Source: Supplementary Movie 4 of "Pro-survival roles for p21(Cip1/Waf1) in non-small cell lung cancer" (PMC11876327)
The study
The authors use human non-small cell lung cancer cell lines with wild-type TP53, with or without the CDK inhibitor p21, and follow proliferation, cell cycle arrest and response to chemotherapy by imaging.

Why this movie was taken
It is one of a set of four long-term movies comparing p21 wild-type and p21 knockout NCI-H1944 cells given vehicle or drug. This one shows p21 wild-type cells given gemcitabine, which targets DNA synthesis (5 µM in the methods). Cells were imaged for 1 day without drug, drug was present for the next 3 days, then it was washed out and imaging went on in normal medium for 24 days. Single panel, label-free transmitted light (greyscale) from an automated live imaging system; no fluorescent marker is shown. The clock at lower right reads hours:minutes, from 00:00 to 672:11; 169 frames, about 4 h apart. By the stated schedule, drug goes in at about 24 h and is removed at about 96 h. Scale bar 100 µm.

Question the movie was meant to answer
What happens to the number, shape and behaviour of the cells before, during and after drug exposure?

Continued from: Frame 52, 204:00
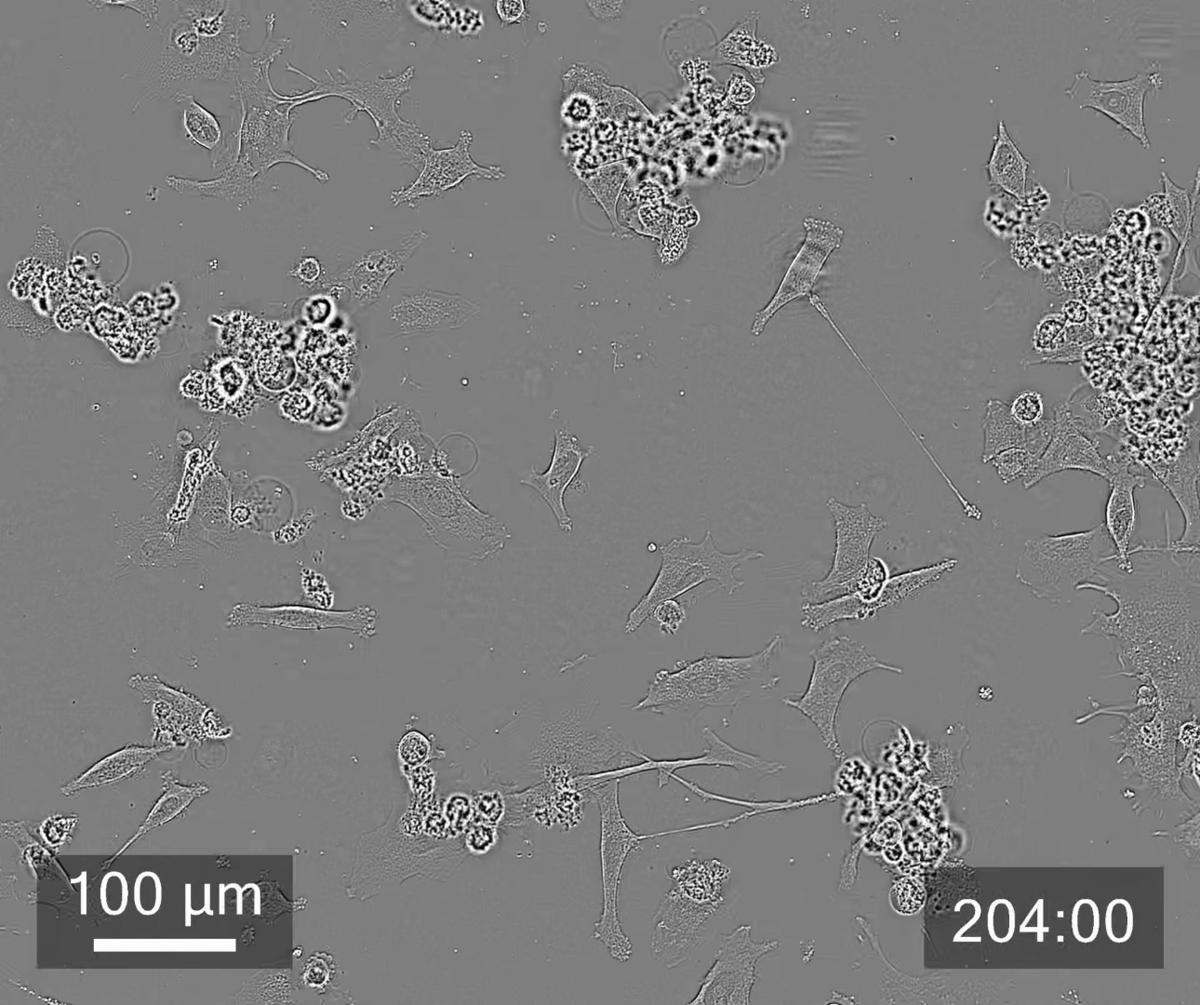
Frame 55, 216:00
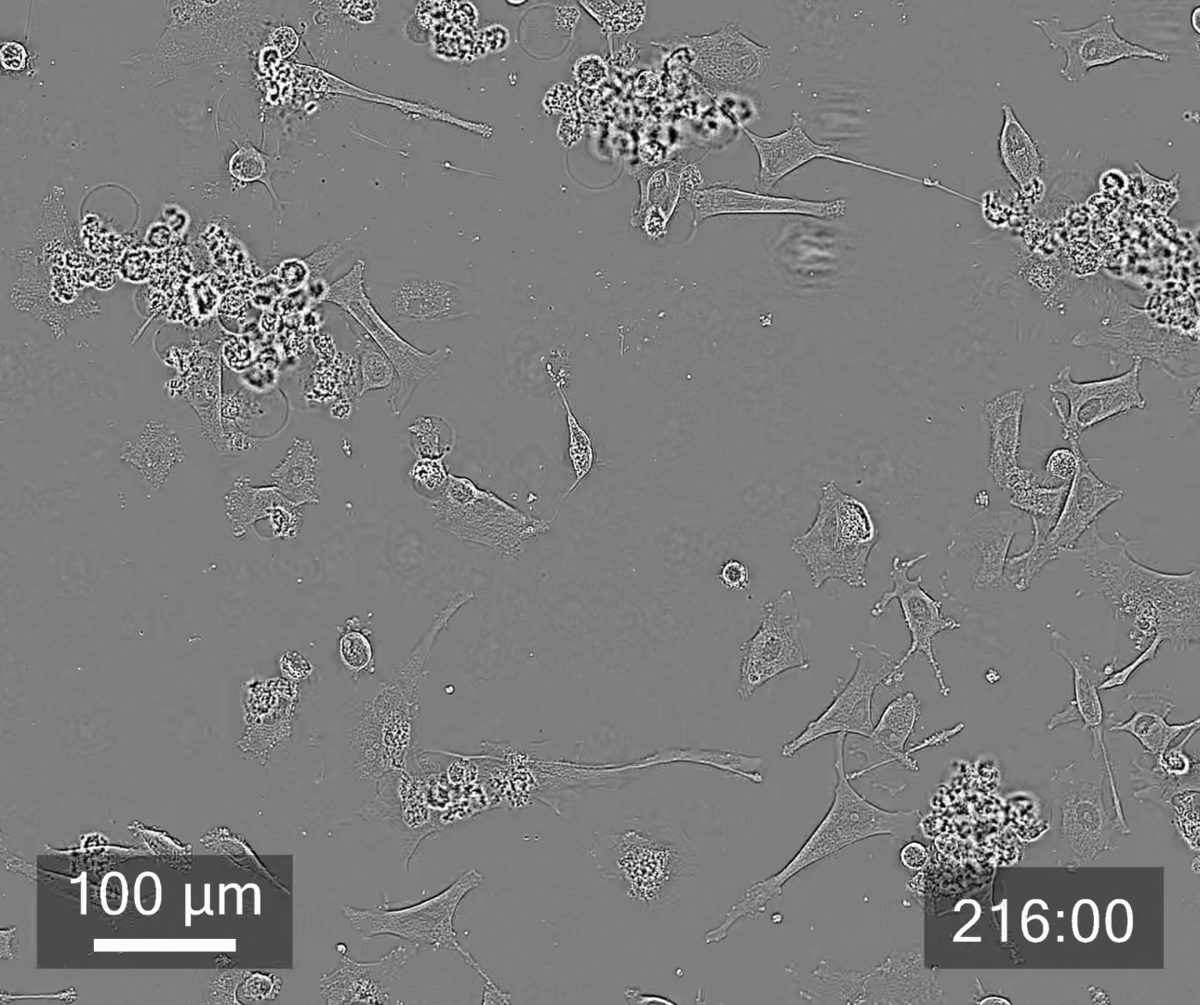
The attached survivors are still moving and hauling dead or dying neighbours, but the dish is not filling in. The left-of-centre aggregate closed its remaining gap with the left-edge one and by 212 h had joined it into a single mass. Flat cells spread at its margins probably pulled the two together, with adhesion between rounded cells helping.

The roughly 200 µm tail right of centre had gone by 208 h, so rear release was delayed rather than lost. What is probably the same cell then sent processes in new directions, and by 216 h a thin one reaches the right-hand aggregate.

More spread cells now flank the lower-right clump, which could be local proliferation, but I see no clear division and migration from beyond the field or from around the clump is as likely. A round cell near the bottom-centre chain stays unspread with small surrounding spheres for at least 8 h, favouring blebbing and death over mitosis. Motility without visible regrowth still fits durable arrest.

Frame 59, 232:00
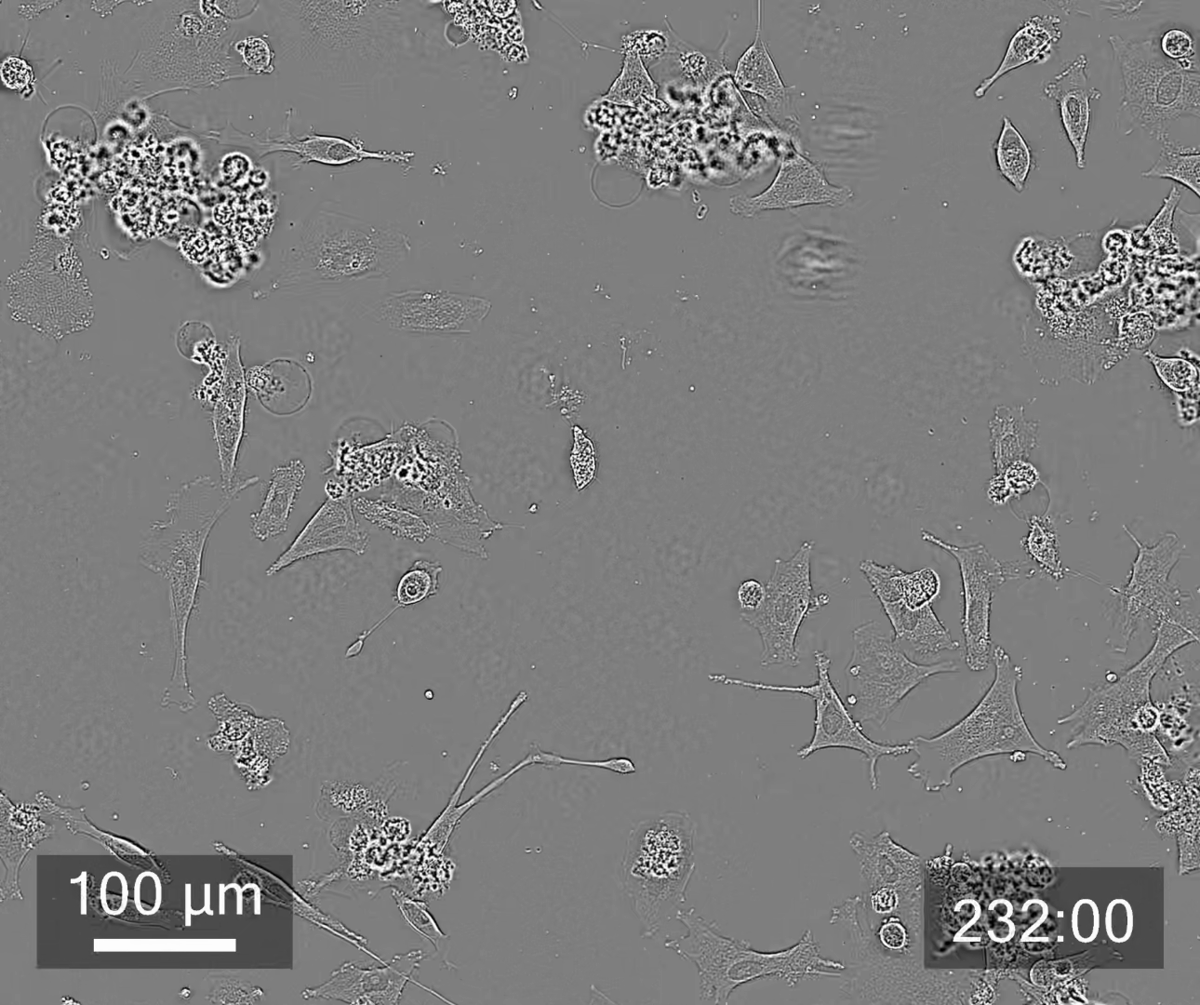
The survivors are still redistributing cell bodies and debris rather than rebuilding the population. Beside the left-hand aggregate, a small rounded cluster separated from the main mass by 220 h, travelled about 60 µm alongside elongated attached cells, and by 232 h lay with another small group over flat cells. Survivors therefore pull pieces out of aggregates as well as gathering them, probably through adhesion and traction. One ballooned sphere there persisted throughout these 16 h, suggesting the swollen membrane of a dead or dying cell that stays intact for hours.

Rounding is not always terminal: above this aggregate, a round cell with thin processes at 216 h has probably respread by 220 h, becoming spindle-shaped without an obvious partner. The long process reaching the right-hand aggregate had gone by 224 h.

Above that aggregate, two compact fusiform cells appear side by side at 228 h where one had been, then separate. Division is possible, but a nearby cell could have crawled in. Without visible mitosis or regrowth, durable arrest still fits best.

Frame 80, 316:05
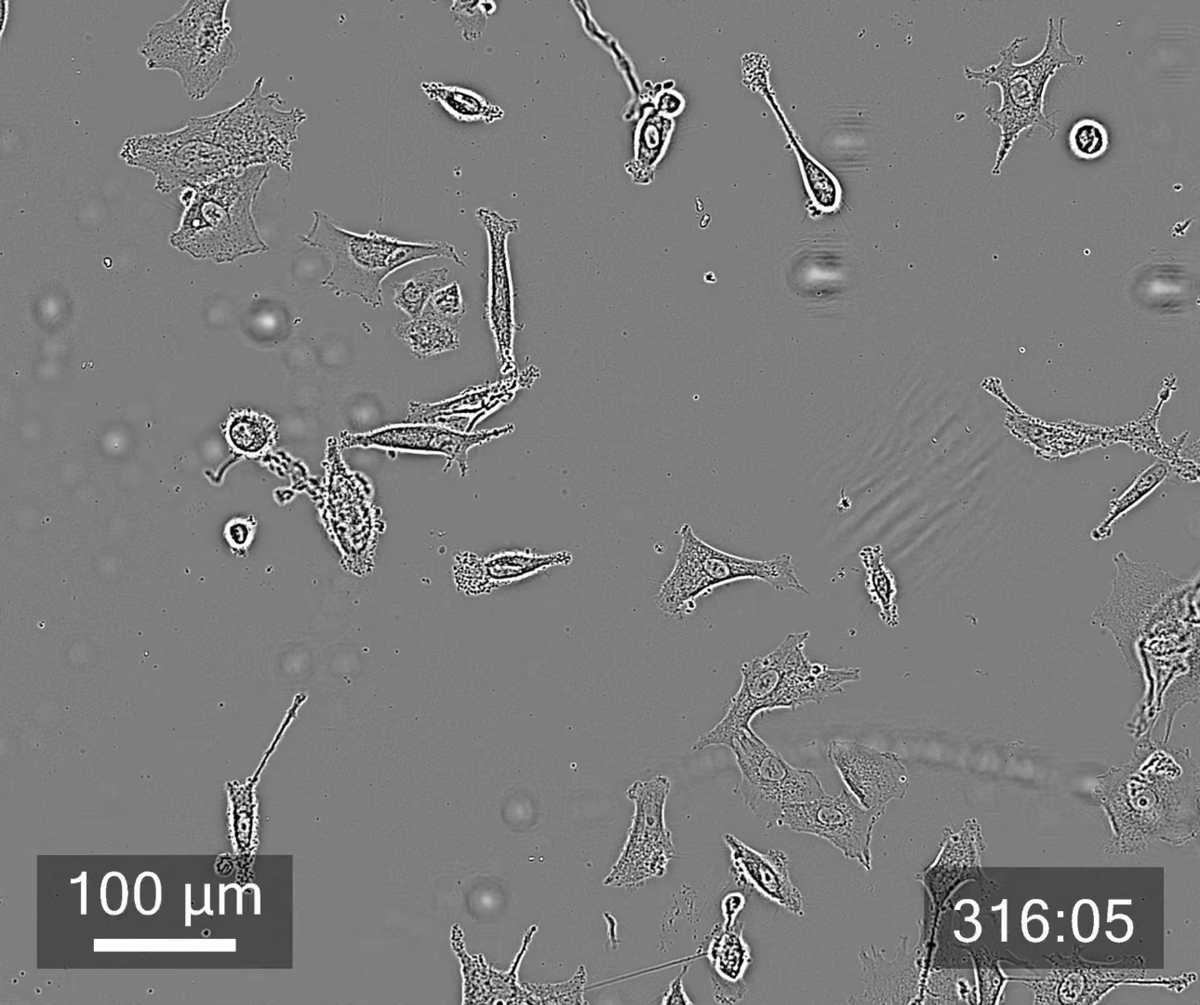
The dish has again lost its dead or dying cells in bulk, and the survivors now stand alone: attached, motile and not yet repopulating it. The large aggregates persist to 264 h 37 min but are gone by 268 h 24 min. Several flat and spindle cells can be matched across that step, displaced only slightly, so the field stayed in place and the aggregates were swept off, probably by another medium exchange. That spread cells held on where the clumps did not confirms how weakly the clumps were attached.

Unlike after the first washout, no large aggregates of rounded cells have re-formed over the next two days. Only small groups appear, such as one at the left at 304 h, so death has probably slowed as the most damaged cells were eliminated.

Survivors range from broad, granular cells to spindles trailing long processes, and they rearrange continually without clearly increasing in number. This still fits durable arrest for most. At upper left, a close-set pair of small flat cells has kept roughly its place since 268 h, and by 316 h three small cells sit together there. That could be a division, but migration is also possible, and no mitosis was captured.

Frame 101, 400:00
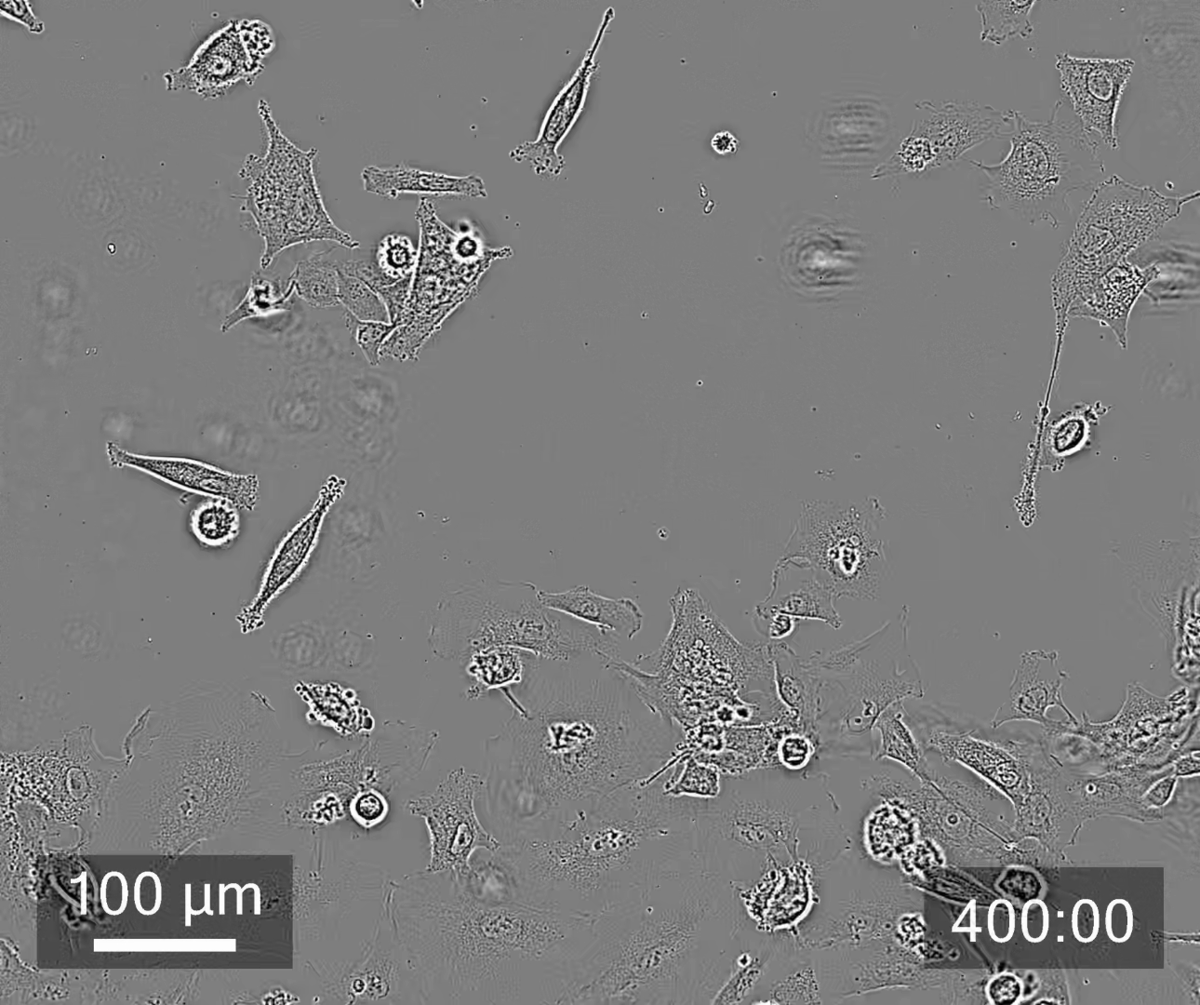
The surviving population is refilling part of the dish for the first time since washout, mainly by immigration. At 372 h only a few cells lined the bottom edge. Flat cells had entered there by 384 h, and by 400 h they cover roughly the lower third, about 16 h of advance at a rate ordinary crawling could supply. Local division would have to be very fast to match that. Some could descend from cells that resumed cycling out of view, but I see no clear mitosis. Many are strikingly thin and broad, some over 100 µm across with clear nuclei, consistent with continued growth during p21-supported arrest, possibly senescence.

The upper field gains no such cover, but something different has begun at upper left. Near where three small cells sat at 316 h, two or three remained in view through 380 h, and from 388 h about half a dozen small, smooth cells lie edge to edge. They may be a young colony founded by a survivor that escaped arrest, though the lineage cannot be followed through every frame. Beside them, a granular cell probably carries the same large vacuole or engulfed body from about 344 h onward while changing shape, so this burden is tolerated for days. Rounded, rough-edged cells also appear among the newcomers, so death probably continues.

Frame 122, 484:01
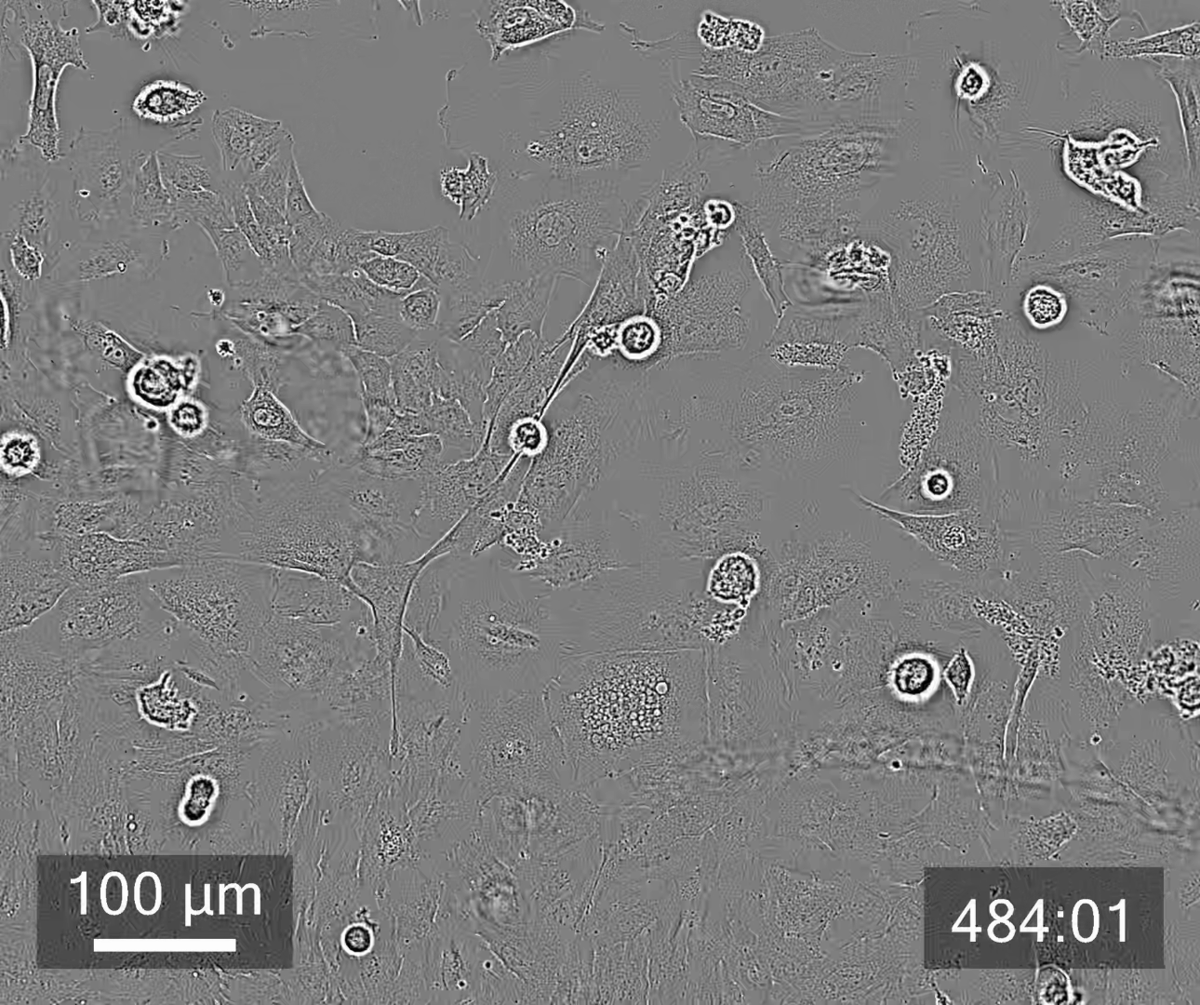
The population is now recovering: attached cells have rebuilt a nearly continuous layer, about 16 days after washout, and some are dividing. Lone cells had entered the bare centre by 416 h, very broad ones filled gaps by 428 h, and most of the space was covered by 472 h.

Immigration clearly contributes, but the small-cell patch at upper left grows from about six cells at 400 h to about a dozen by 428 h and roughly twenty by 456 h, close to one doubling a day. Within it, two small cells joined by a thin bridge and a rounded pair stand at 420 h, and another pair at 436 h; each has flattened by the next frame, as expected for new daughters. Local division by survivors that escaped arrest is therefore the likeliest source. The bilobed cell at lower left could also be dividing.

Giant survivors behave differently. A smooth round cell about 40 µm across stands among the flat cells from 460 to 476 h without dividing. By 480 h a vesicle-packed cell lies close to its track, and by 484 h this has flattened to about 80 µm across, so it is probably the same cell respreading after a failed mitosis or temporary detachment. Huge flat cells, probably still arrested, persist, and rough rounded cells suggest death continues. Toward the bottom, crowded cells lie parallel, probably aligned by contact.

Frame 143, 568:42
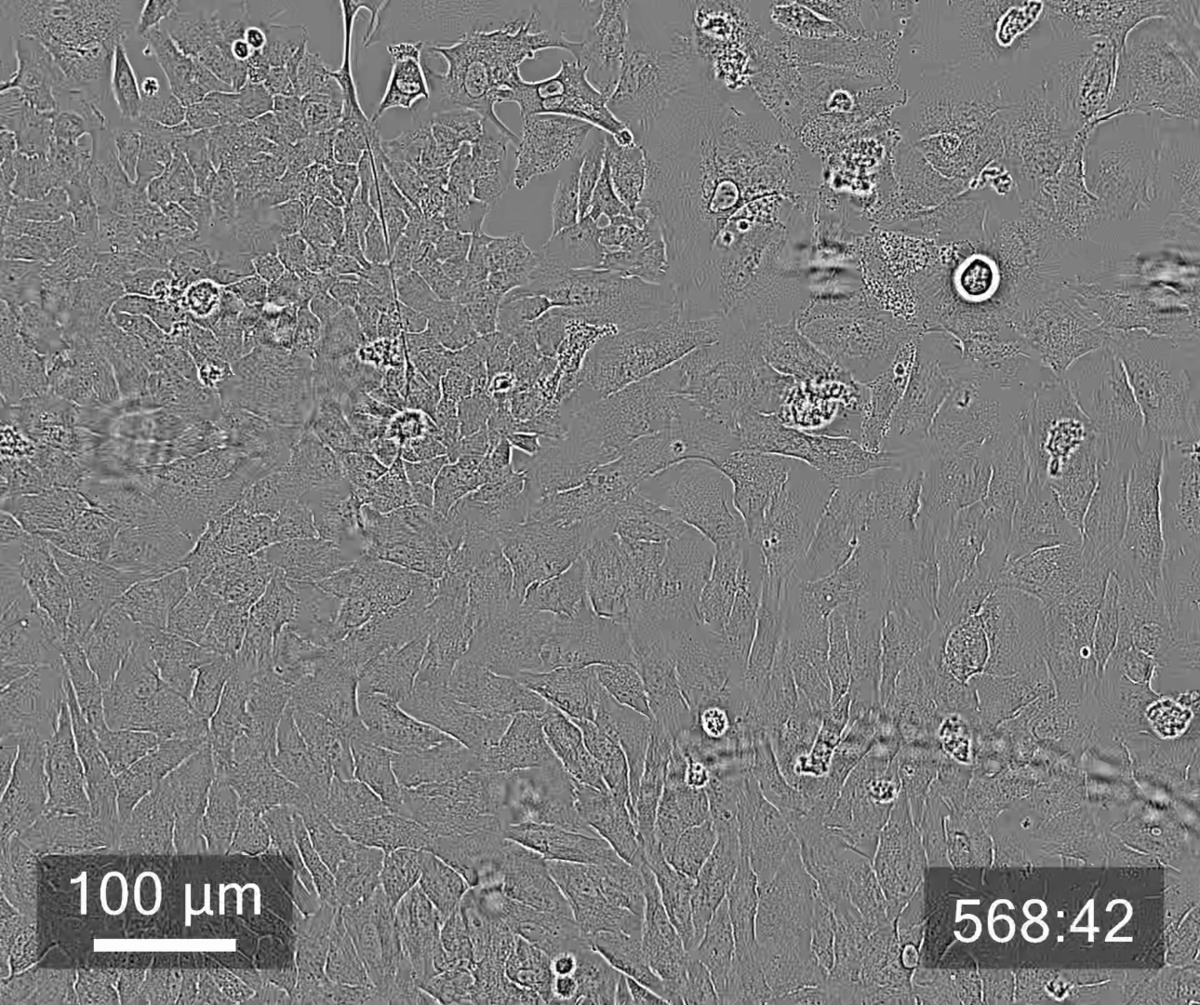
The dividing fraction is now spreading, so survivors' descendants are closing the layer about 20 days after washout. The small, closely packed cells at upper left expand by 528 h into a recognisable cobblestone sheet that keeps enlarging. Below it, slender cells crowd into roughly parallel arrays, probably aligned by contact. Pairs of small, smooth round cells appear among the lower cells at 528 and 552 h and are gone from those spots 12 to 16 h later, as expected if new daughters flatten. At 560 h a bilobed cell well to the right of the sheet is gone 4 h later, so division is probably not confined to the colony; fresh pairs lie at the top and bottom edges now. Durable arrest therefore holds for only a fraction of survivors.

Recovery stays uneven. The vesicle-packed giant cell is gone by 492 h, when a ragged mass with scattered particles lies near its place, suggesting that it ruptured. Upper-right cells remain broad, granular and loosely spaced, probably arrested or damaged. Large round cells there stay unspread from about 520 h, one of them to the present frame, too long for normal mitosis, suggesting stalled mitosis or death. If p21 protected the regrowing cells by delaying replication, its activity must since have fallen, but the movie cannot show that.

